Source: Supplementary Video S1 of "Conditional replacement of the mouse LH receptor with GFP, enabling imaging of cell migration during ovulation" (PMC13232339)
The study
The authors made a mouse line, Lhr-COIN, in which Cre recombinase replaces the coding sequence of the luteinizing hormone receptor (LHR) with eGFP. They use it as a reporter of LHR-expressing cells and as a conditional knockout.

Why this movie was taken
To follow LHR-expressing cells live after hormone treatment. A cluster of preovulatory follicles was dissected from a 23–26-day-old mouse with one Lhr allele and one eGFP allele (globally or only in granulosa cells; which is not stated for this movie). It was cultured on a Millicell membrane for 24 hours with 1 nM FSH, which induces LHR expression in outer mural granulosa cells, and then given 10 nM LH. Green is eGFP, marking cells that express the LHR gene; grey is the transmitted-light view. Single panel, confocal, one image every 15 min, from 0 to 15 hours after LH (printed clock). Scale bar 100 µm. A separate movie shows a control without LH.

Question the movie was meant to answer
Does the distribution of the eGFP-expressing cells, or the appearance of the follicles, change over the hours after LH, and if so how and when?

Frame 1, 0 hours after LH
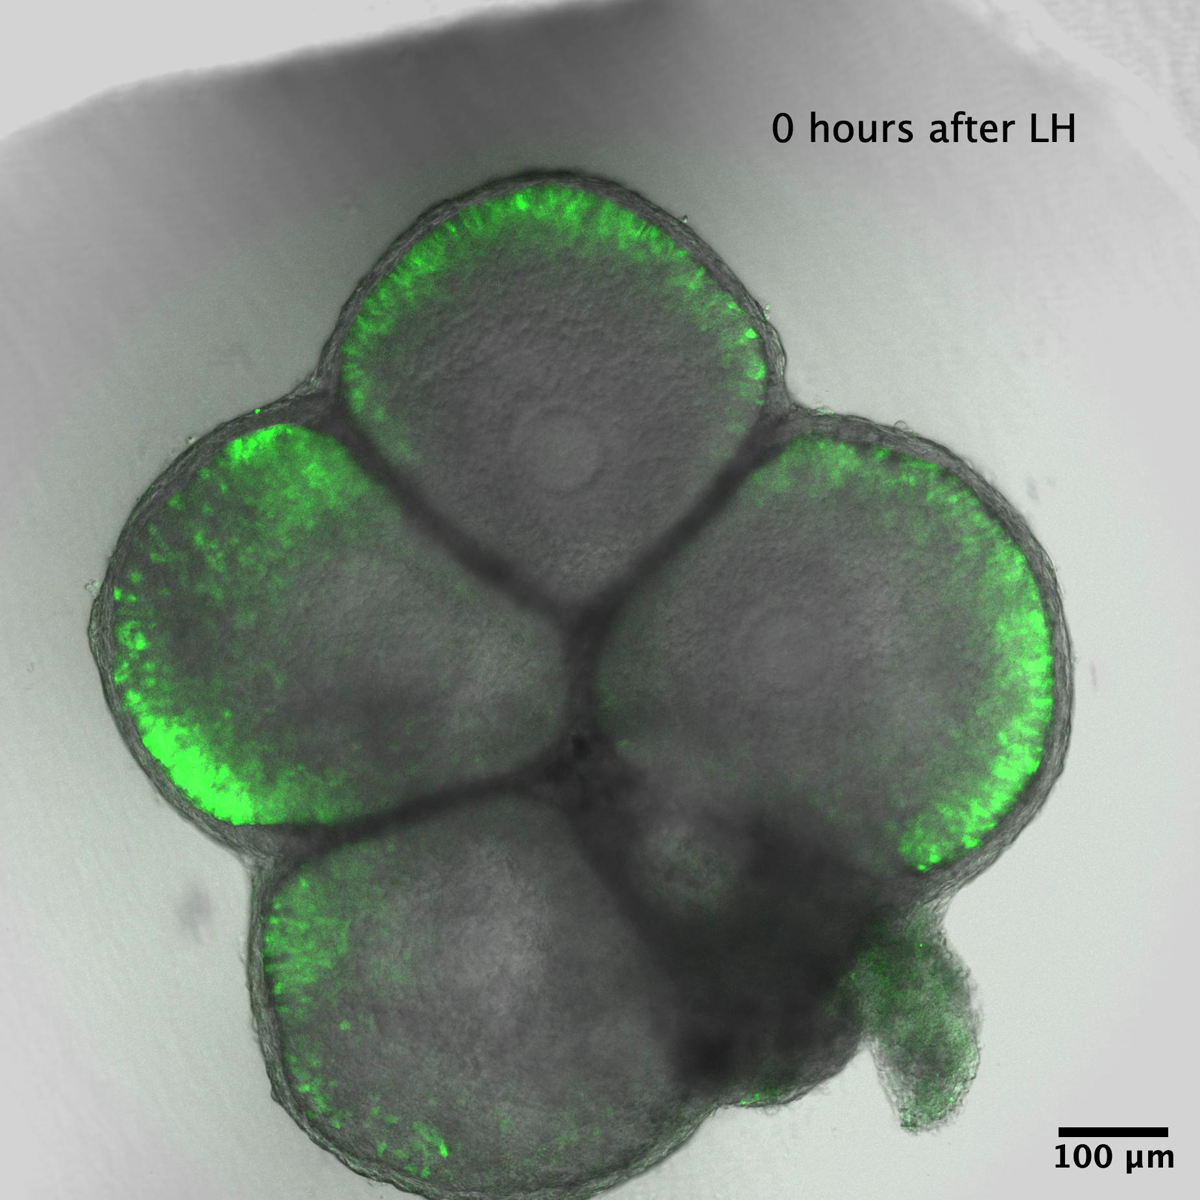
Four preovulatory follicles stand ready to receive the ovulatory signal. In each, a theca shell and basal lamina enclose layers of mural granulosa cells, with a cumulus-wrapped oocyte inside. A large pale sphere deep in two of the follicles is probably that oocyte.

FSH has already primed the outer mural cells to transcribe the Lhr locus. eGFP therefore fills a peripheral band a few cells deep, fades inward and is essentially absent around the oocyte. Many labelled cells are elongated, pointing inward from the basal lamina like an epithelium. Expression is patchy: some arcs of the wall are intense, and it is weakest where follicles press together, perhaps because FSH or oxygen reaches those sides less well, or because the thick tissue there hides signal. The fibrous theca shows little eGFP, which could mean weak expression or a granulosa-only reporter.

From other work, LH acts on these outer cells through Gs and cAMP, and signals spread inward through gap junctions and EGF-like factors to restart oocyte meiosis, expand the cumulus and prepare for rupture. These cells keep one working Lhr allele, so they should respond. The experiment now asks whether they stay at the wall or move. Because eGFP is long-lived, it can track cells even if Lhr transcription falls.

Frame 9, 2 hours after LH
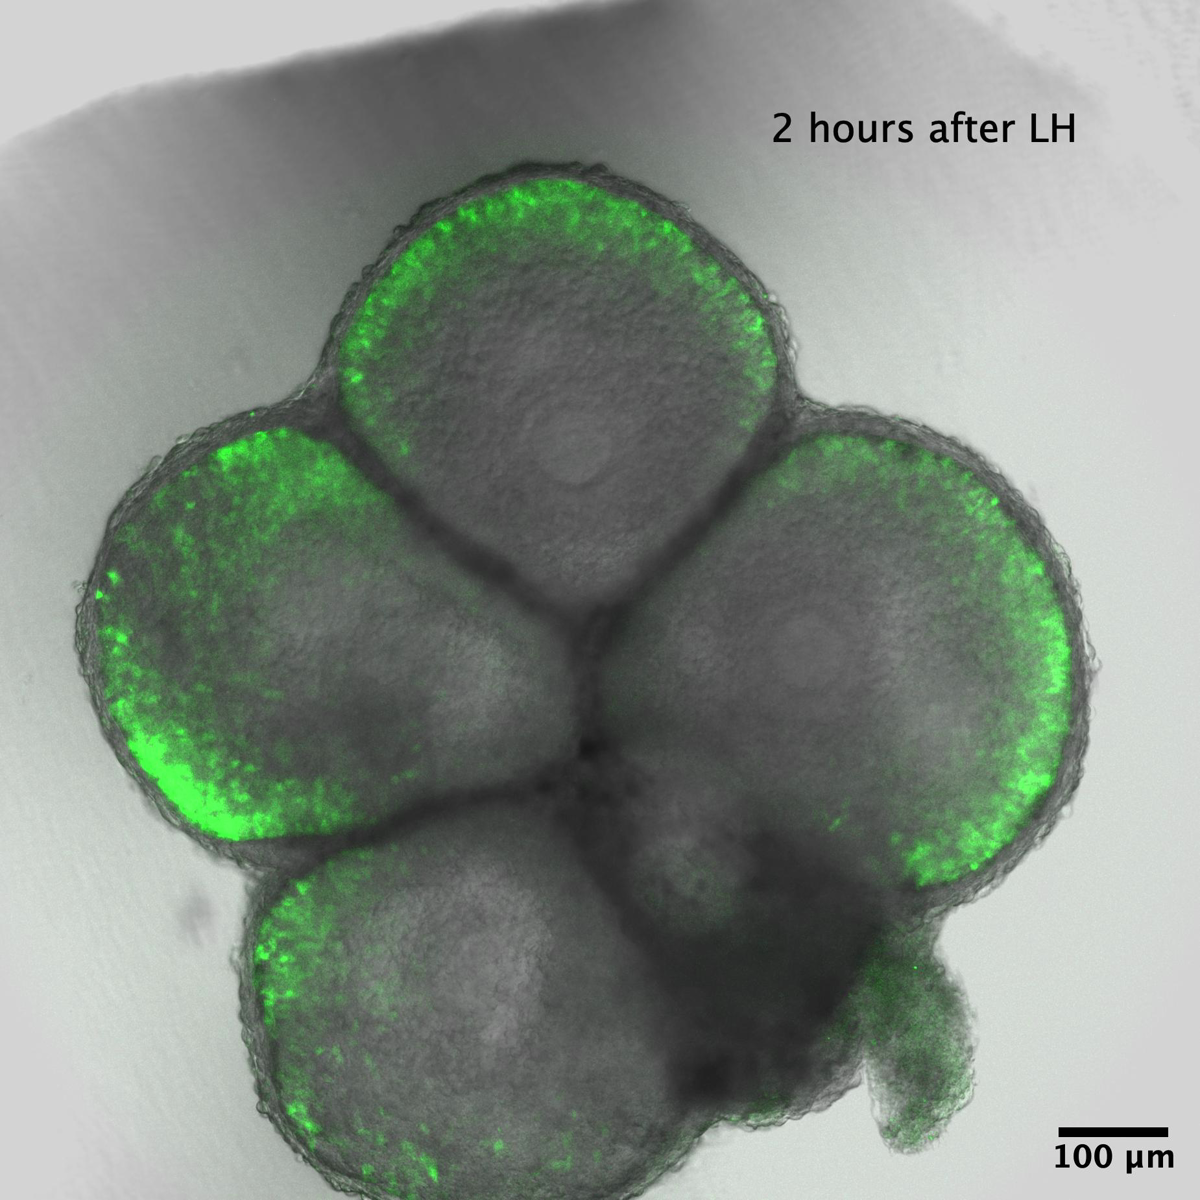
The LHR-expressing cells hold their place at the wall while the follicles begin to swell. Each follicle keeps its peripheral eGFP band and dim centre, and the band's depth changes by no more than a few micrometres. Many labelled cells in the uppermost follicle still point inward from the basal lamina, so the epithelial arrangement is intact. In other work, LH raises cAMP in the outer mural cells within about ten minutes and restarts meiosis at roughly 2–4 hours (PMC12704752), so signalling is probably well under way before these cells visibly rearrange.

The cluster hardly changes in the first hour, then widens by about 3–4% in the second, which suggests fluid uptake or flattening on the membrane. A small shift of the optical section, which would also explain a dimmer band in the right follicle, may add to it. The outer surface changes from smooth to bumpy over the same hour, perhaps as thecal or surface cells round up. The oocyte-like spheres remain, but their nuclei are not resolved, so meiotic resumption cannot be judged. Only the no-LH control can tie these changes to LH.

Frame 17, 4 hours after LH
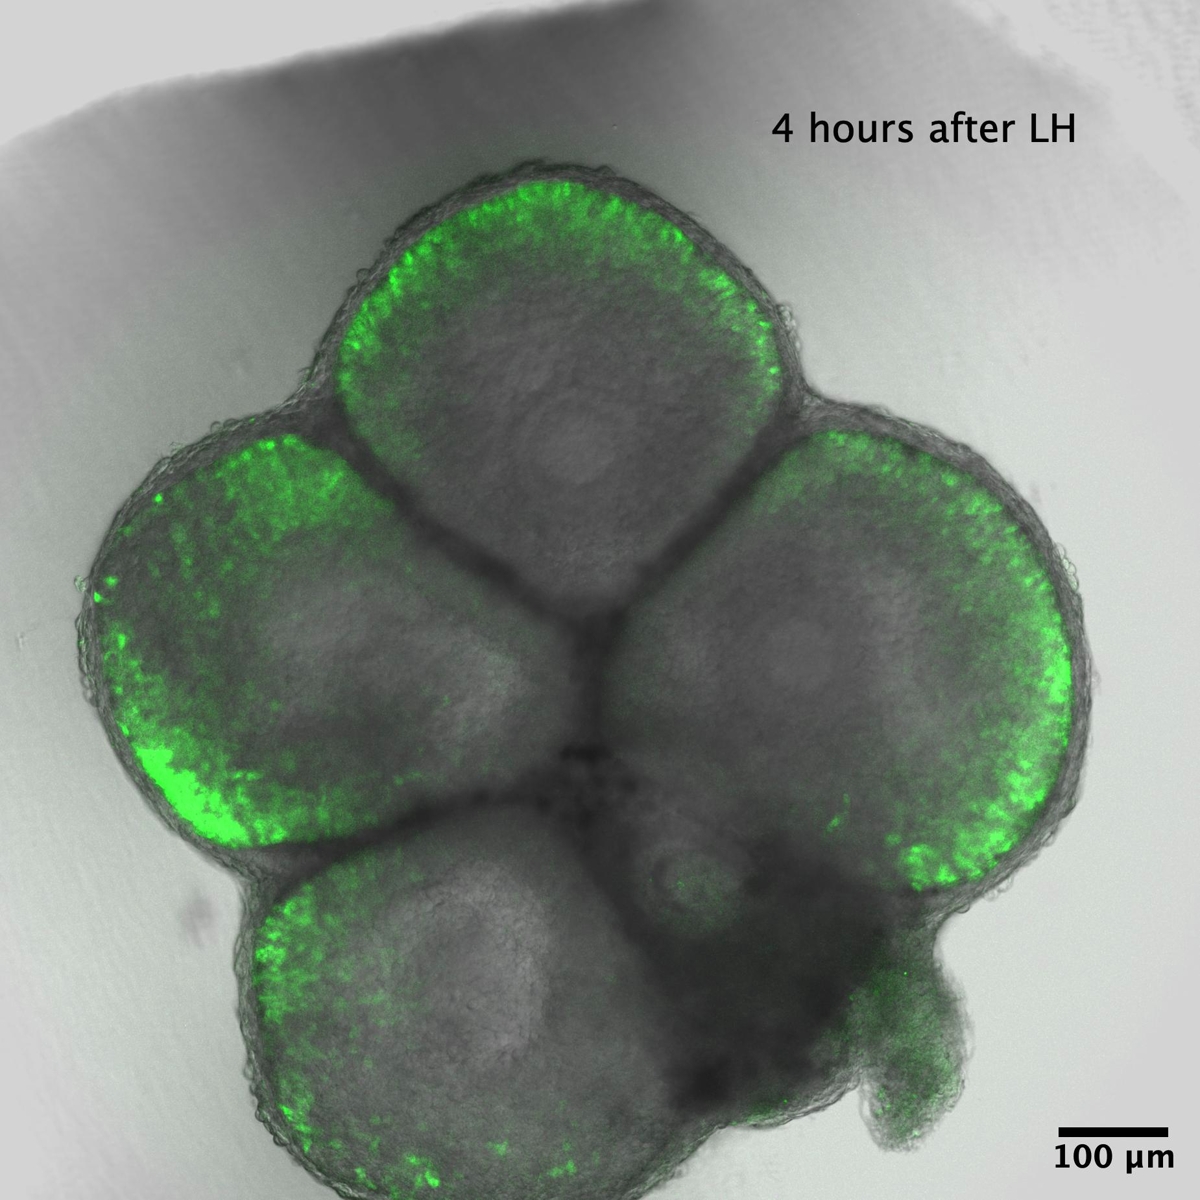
The LHR-expressing cells remain anchored at the follicle wall, and their layer has barely deepened. In the uppermost and right follicles the inner edge of the eGFP band looks more diffuse and lies only about 5–15 µm farther in. In the leftmost follicle, the intense arc becomes a little more ragged, with short streaks pointing inward, but its labelled cells lie no deeper on average. The streaks may be cells elongating along the basal-to-inner axis, which mural cells already showed at the start; they do not yet show cells leaving the basal lamina. So small and uneven a change could also come from a slight focus shift, so sustained migration is not shown.

The cluster has stopped widening, while its surface stays bumpy. The outlines of the two oocyte-like spheres look softer, but without visible nuclei this cannot report meiotic resumption, which in other work occurs about 2–4 hours after LH (PMC12704752).

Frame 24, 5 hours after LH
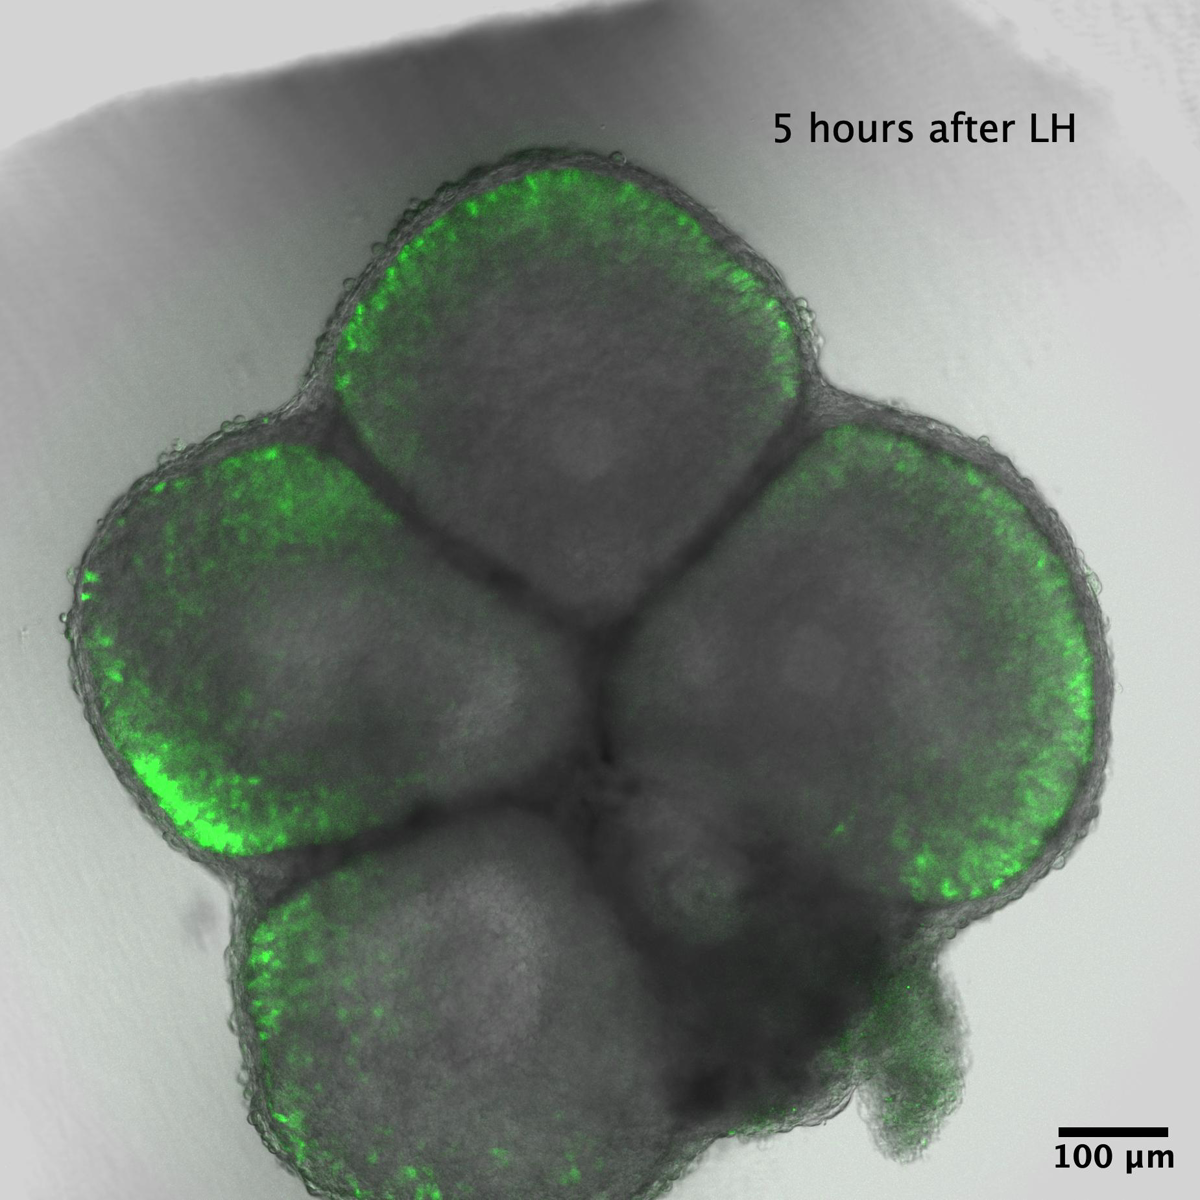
The follicles swell again while their LHR-expressing cells stay at the wall. The cluster widens by about 3% over nearly two hours, and the right and uppermost follicles bulge outward most. Fluid uptake is a likely cause: in other work on isolated mouse follicles, cumulus cells secrete hyaluronan after the ovulatory signal, which draws water in osmotically (PMC11567896). Flattening on the membrane could also contribute. More rounded cells or blebs protrude from the outer surface, suggesting that the thecal or surface layer is loosening.

eGFP dims by about a fifth in all four follicles together within the first half hour, then more slowly in the right one, where inward-pointing streaks are still visible. The band's inner edge does not advance; it draws back slightly toward the wall. Four separate follicles are unlikely to lose labelled cells or lower their Lhr transcription in step so quickly, and eGFP is stable, so a shifted optical section is the best explanation for the sudden dimming and probably for the fainter oocyte outlines. Early cumulus expansion could also blur those outlines. Inward migration remains unshown.

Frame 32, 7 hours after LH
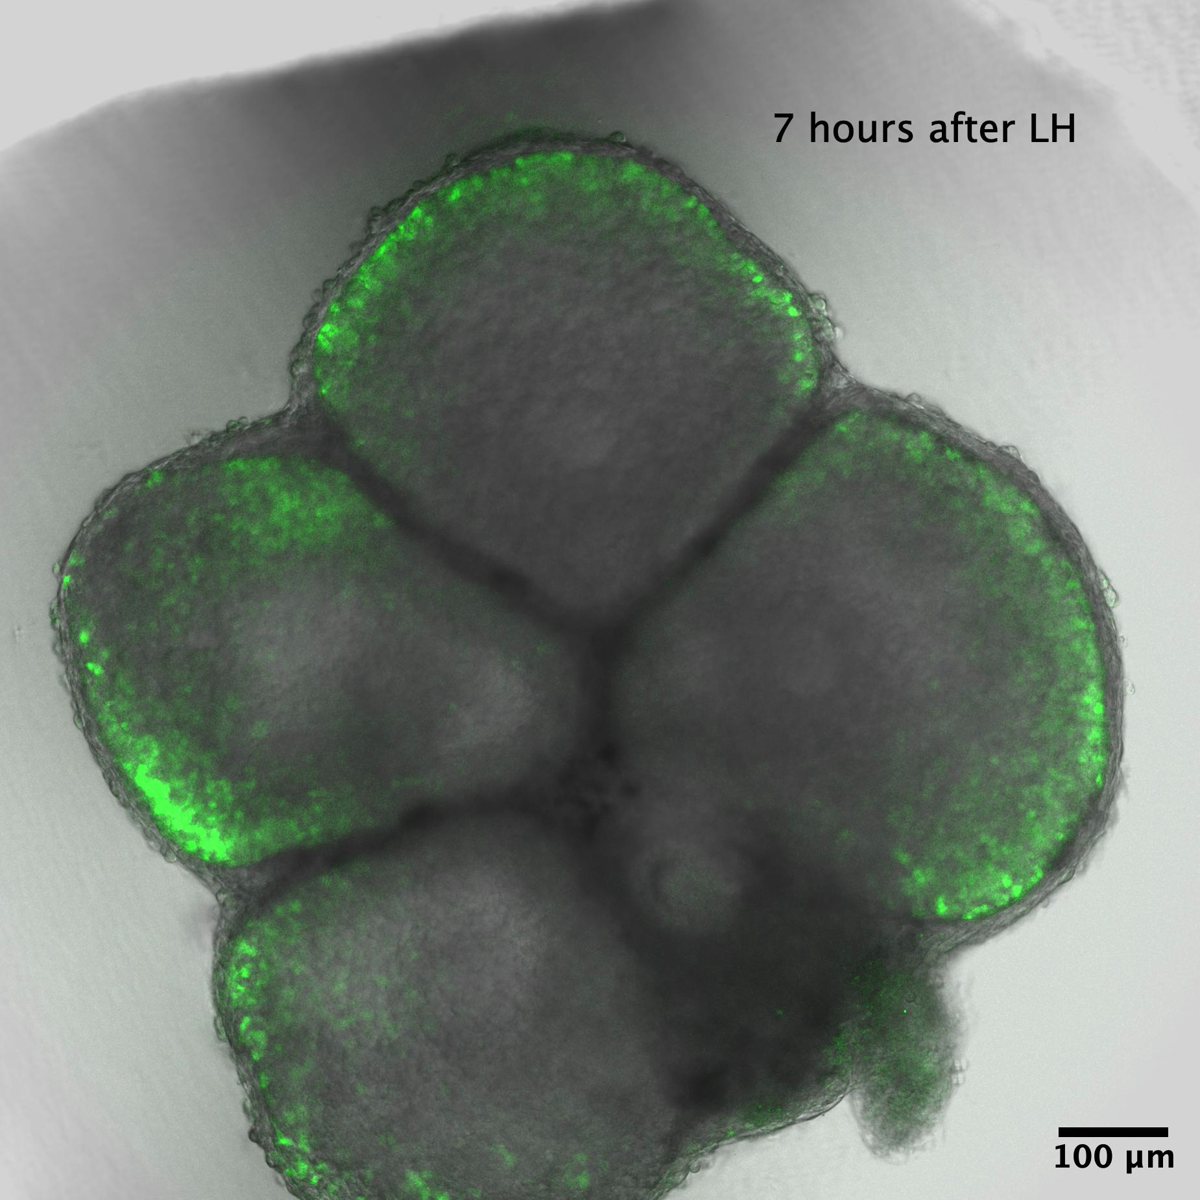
The follicles keep swelling, and the LHR-expressing cells are becoming rounder while still lining the wall. The cluster widens another 2–3% over two hours, more slowly than in the previous interval. The uppermost follicle stretches most, its labelled rim becoming about a tenth wider. Fluid drawn in osmotically or flattening on the membrane could both explain this.

In the right follicle, the inward-pointing streaks gradually give way to compact, separate cells, and the uppermost follicle's rim changes similarly. LH-driven cAMP may be remodelling actin and weakening adhesion, perhaps a step toward leaving the epithelium, but a changed viewing plane could also make elongated cells look round.

Inward migration is still not shown. The uppermost follicle's band is a little thinner and tighter against the wall, as expected of a layer stretched over a larger follicle, and the layers of the right and leftmost follicles are no deeper on average than at the start. Persistent bright wall cells also argue against general loss of eGFP, but cannot report current Lhr transcription.

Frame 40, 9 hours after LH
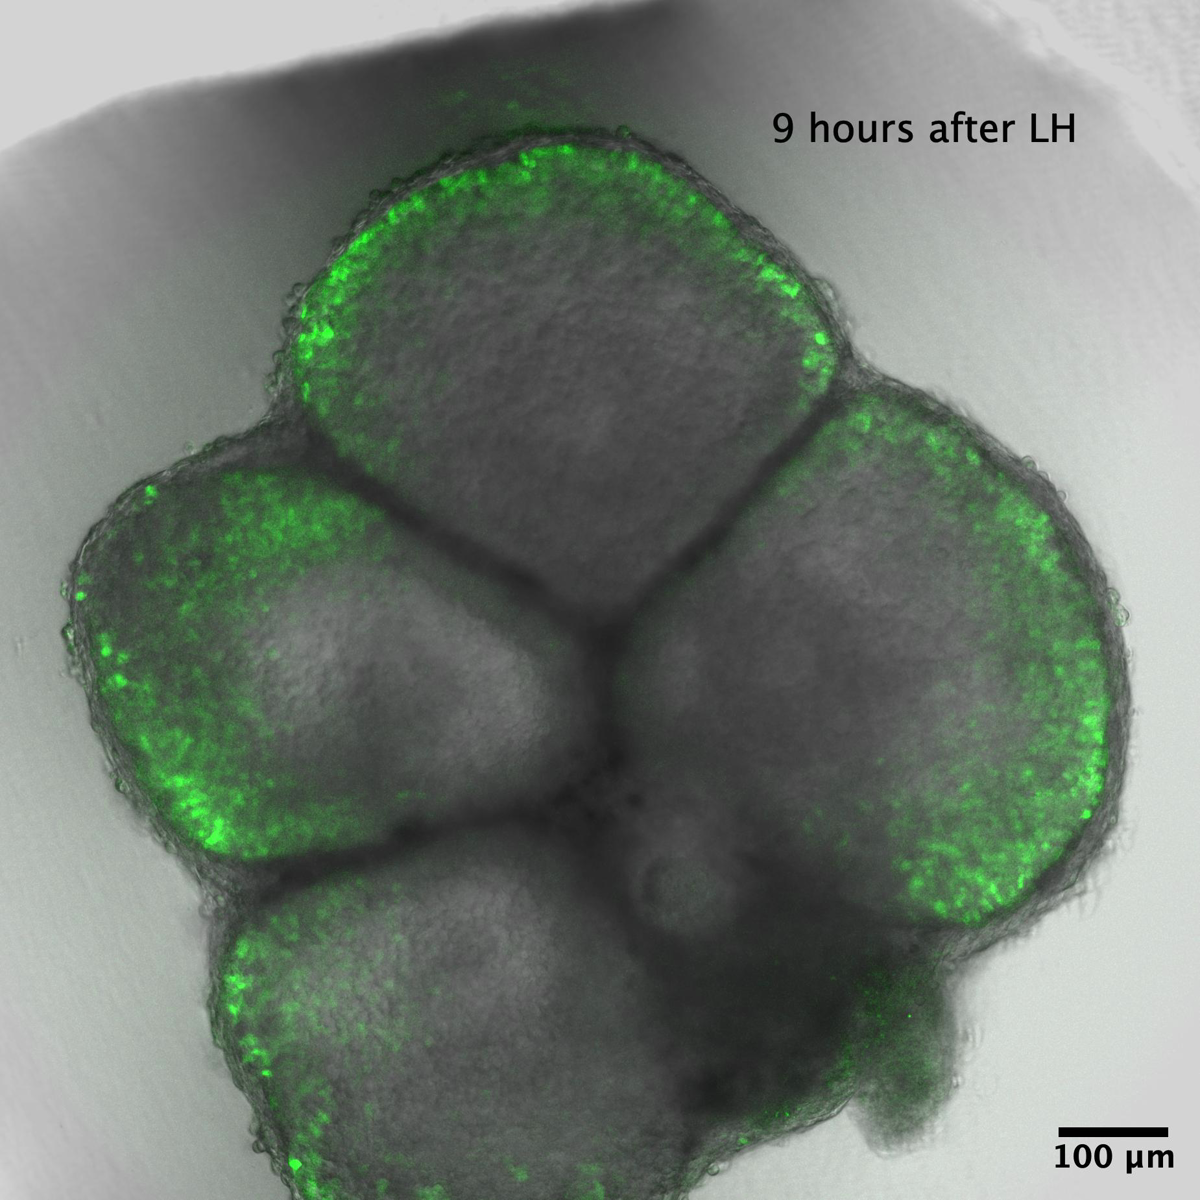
LHR-expressing cells now begin to leave the wall and spread inward in three of the four follicles. The leftmost shows it most clearly: its intense arc stays compact until a little after 8 hours, then breaks into inward-pointing streaks and separate cells over the next hour or so, and labelled cells fill the zone between wall and pale centre. The layers of the right and lowest follicles deepen over the same period. In each, half of the labelled area comes to lie about a third or more deeper than two hours earlier. Movement is the simplest reading, since new Lhr transcription would not detach bright cells from the wall, but a shifted optical section through the curved wall could add to it.

Probably, LH-driven cytoskeletal change lets these cells elongate and release the basal lamina, as reported in other work.

The right follicle deepens its layer while still at full size, so compression cannot explain it. The uppermost follicle's labelled rim widens about 7–8% yet stays peripheral. The leftmost follicle's outer edge draws in by about 10 µm from about 8 hours, and total cluster width barely changes. Follicles are thus reshaping unevenly; contraction beginning in one before the others, pressure from neighbours or fluid redistribution could explain that. In other work, isolated follicles start to contract about 8 hours after the ovulatory signal (PMC11567896).

